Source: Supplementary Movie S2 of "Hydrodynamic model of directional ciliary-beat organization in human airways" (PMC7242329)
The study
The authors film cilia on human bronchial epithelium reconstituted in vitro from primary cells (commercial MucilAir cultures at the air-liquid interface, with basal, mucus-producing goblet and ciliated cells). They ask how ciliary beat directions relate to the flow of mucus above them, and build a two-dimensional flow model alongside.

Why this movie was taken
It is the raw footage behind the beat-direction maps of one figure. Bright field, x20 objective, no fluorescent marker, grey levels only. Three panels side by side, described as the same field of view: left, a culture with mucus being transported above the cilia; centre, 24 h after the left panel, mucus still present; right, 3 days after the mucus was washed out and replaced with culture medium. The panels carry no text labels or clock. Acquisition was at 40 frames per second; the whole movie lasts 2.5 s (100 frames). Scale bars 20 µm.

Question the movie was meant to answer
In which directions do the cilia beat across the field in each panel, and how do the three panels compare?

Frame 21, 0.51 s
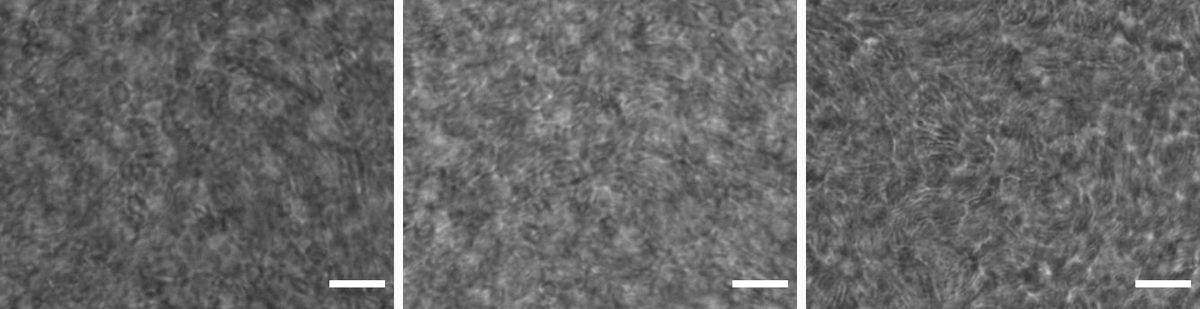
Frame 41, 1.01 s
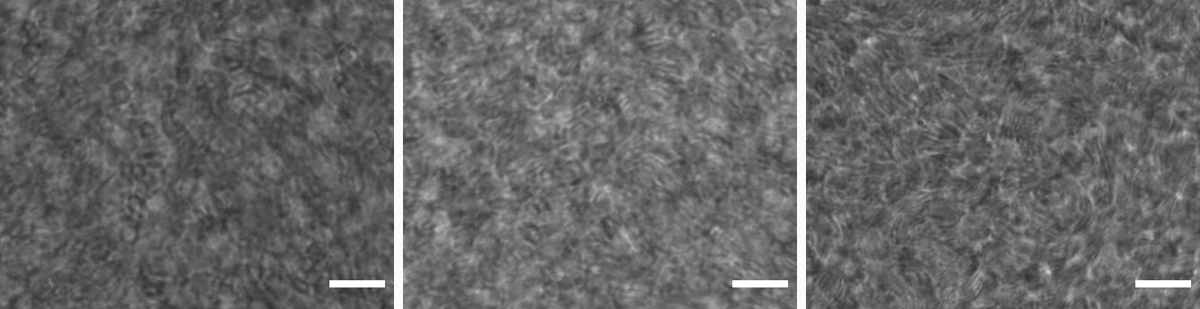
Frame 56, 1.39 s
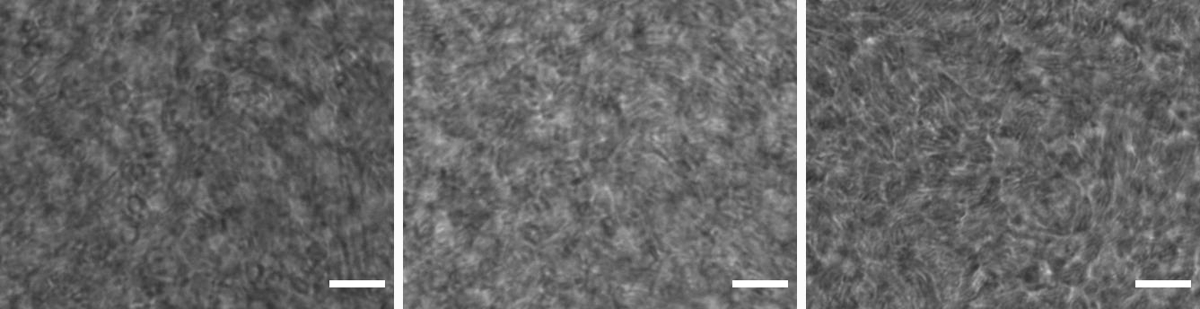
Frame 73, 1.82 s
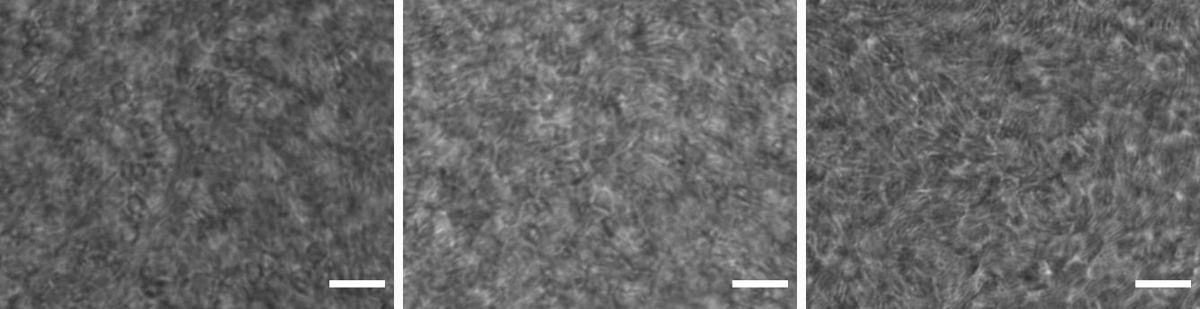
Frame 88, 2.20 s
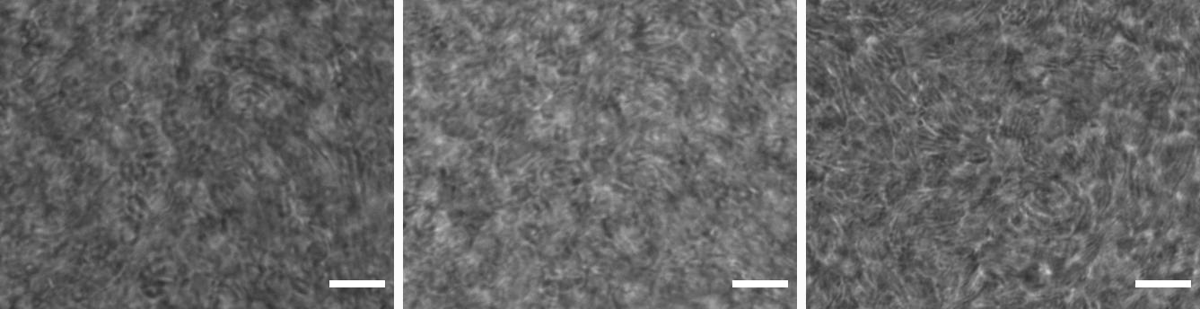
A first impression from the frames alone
Long parallel bands come and go at one margin while phase passes across them: possibly metachronal wave crests, not shafts. The frames show several long, nearly parallel bands at one margin, clear around 0.51, 1.26, 1.39 and 2.20 s and fainter between. They look longer than a 6-7 µm airway cilium. My notes found beat phase passing sideways across them from the margin inward, throughout the clip, and more weakly at the same place at 24 h. My notes called the bands aligned shafts. Bands longer than one cilium that travel perpendicular to their length are also what wave crests of many phase-staggered cilia would look like. If so, band orientation here reports the wavefront, and an axis map made from streak orientation would mix two quantities. End-to-end rows of shafts, or shafts swinging sideways in recovery, remain possible. Coordinated waves under flowing mucus that weaken within a day would be worth explaining.

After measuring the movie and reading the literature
One patch of cilia bands drifts one way
In one 50-micrometre patch of one cultured human airway, bands made by beating cilia appear once per beat and drift sideways in a single shared direction, roughly against the mucus flow; no wave spanning the patch was found, but the film is too slow to tell tufts swinging sideways from tiny waves inside single cells.

What is missing comes first: at 40 frames per second no single shaft or fast stroke is resolved, so the cause of the motion is untested, and everything below concerns one patch in one field.

The bands are real and follow the beat. They brighten about every five frames, matching beating near 7-8 Hz. The first reader's scattered clear frames are repeats of one beat phase. They are not unusually long: correlation along them is about 5 µm, and bands over 10 µm are commoner there a day later.

The sideways travel is also seen. In a 50 µm region all 25 overlapping windows, 9 of 9 touching ones, move leftward, with one sign in 7 of 7 strips through the clip and at the second harmonic. Brightness alone agrees in 24 of 25 windows, against 49 of 125 elsewhere. Corrected for choosing the region, p is 0.005 or 0.06 depending on whether independent units are 17 or 26 µm. It is weaker at 24 h and has no direction after washing. Mucus here moves right, so the drift runs roughly upstream. Streaks generally appear to move across themselves; the shared sign is the informative part.

A wave locked across the margin is not supported. Beat phase taken from brightness loses order by about 6 µm, whereas synthetic locked waves stay ordered past 11 µm. Two cell-scale readings do fit. Cells with random timing and a slow one-way sweep reproduce the travel and its short range. So do wavelets confined to single cells, and steady envelope drift in 5 of 5 patches is what wavelets would also give. I lean to tufts swinging sideways, as recovering airway cilia are known to do, at about 42%, because it needs no added phase pattern within cells. I withdrew one argument: strong flashing does not exclude waves.

The warning about the orientation map survives as a question. The paper takes beat direction from a structure tensor on a standard-deviation projection, and Fig. 1a draws directors along these bands, an axis I reproduce. Rows drawn back along an axis across the bands would move the same way, about 23%. I found no phase analysis in the paper.

Local synchrony with a tissue-wide direction at an angle to the beat is known in zebrafish nose; in tracheas waves were reported travelling with mucus, not against it. Filming at 200 fps or more with resolved tips, or basal-foot staining, would decide.

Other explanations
(1) Rows of cilia seen edge-on, drawn back along a stroke axis lying ACROSS the bands, about 23%. For: travel (about 200°) is nearly opposite to local mucus motion (0-14°; weak correlation peaks 0.06-0.09). Against: projected trails run along the bands. By motion alone it is the same as the best guess; stroke axis untested.
(2) Metachronal wavelets inside single cells, not locked between cells, about 22%. For: synthetic within-cell wavelets fit; points b and c above. Against: data carrier and envelope can be had without them; no direct evidence.
(3) One wave locked across the margin, the first reader's idea in full, about 4%. Against: synthetic locked 25 µm waves keep vector coherence 0.7-0.8 at 5.8-11.6 µm; the data give 0.06-0.10. A locked 8 µm wave keeps per-pair coherence 0.89; the data give 0.3-0.4. 
(4) Optical: defocus fringes or the aperture problem, about 9%. For: travel lies within 30° of the streak normal in 67% of the whole left panel. Against: explains the axis, not the shared sign.
(5) Temporal aliasing: rejected if beating is the ordinary 5-15 Hz (established knowledge).

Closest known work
PMC9940908 (zebrafish nose; opened in passages) is nearest: pixel-wise Fourier phase gradients, synchrony only local, wave direction consistent across tissue and at an angle to beat direction. Same: short-range order with a shared direction. Differs: another organ, many fish, beat direction measured independently from basal feet. PMC8827335 (mammal and bird tracheas; opened in passages): wavelets that lose correlation within one wavelength and travel WITH mucus; here travel is against it. It also cites about 6 µm wavelengths in human sinus mucosa and describes the sideways recovery sweep. PMC5799192 (Khelloufi 2018; opened in passages): same culture type, streak-based orientation map; no phase travel in the passages read. PMC11444503 (human bronchus, ferret trachea; opened in passages): metachrony defined by phase, different imaging. PMC7468155 (human trachea; opened in passages): neighbouring cells start beats at different times. Left as new: only that one patch of human culture under mucus shows a shared sideways sign directed against mucus.

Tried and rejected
Contrast flashing as proof against waves: withdrawn. Six strips gave 8-110 times background (lowest 8.2, inside the plain-wave null of 9), but a synthetic 25 µm wave of bars with no slow sweep also gives 75-113. Synthetic field beating exactly in phase: does not fit, vector coherence 0.94 at 8.7 µm. Wavelength from envelope: 8 µm read as 32 and 25 as 275, so no wavelength is claimed. Local 3D Fourier asymmetry: frame-shuffled null reached 0.46-0.54. Pairwise phase coherence: null median 0.31, 95th percentile 0.59. Band length as a mark of crests: not special. Weakening in a day: seen in net sign (0.52 to 0.34) but contrast differs and n = 1, so no cause is claimed.

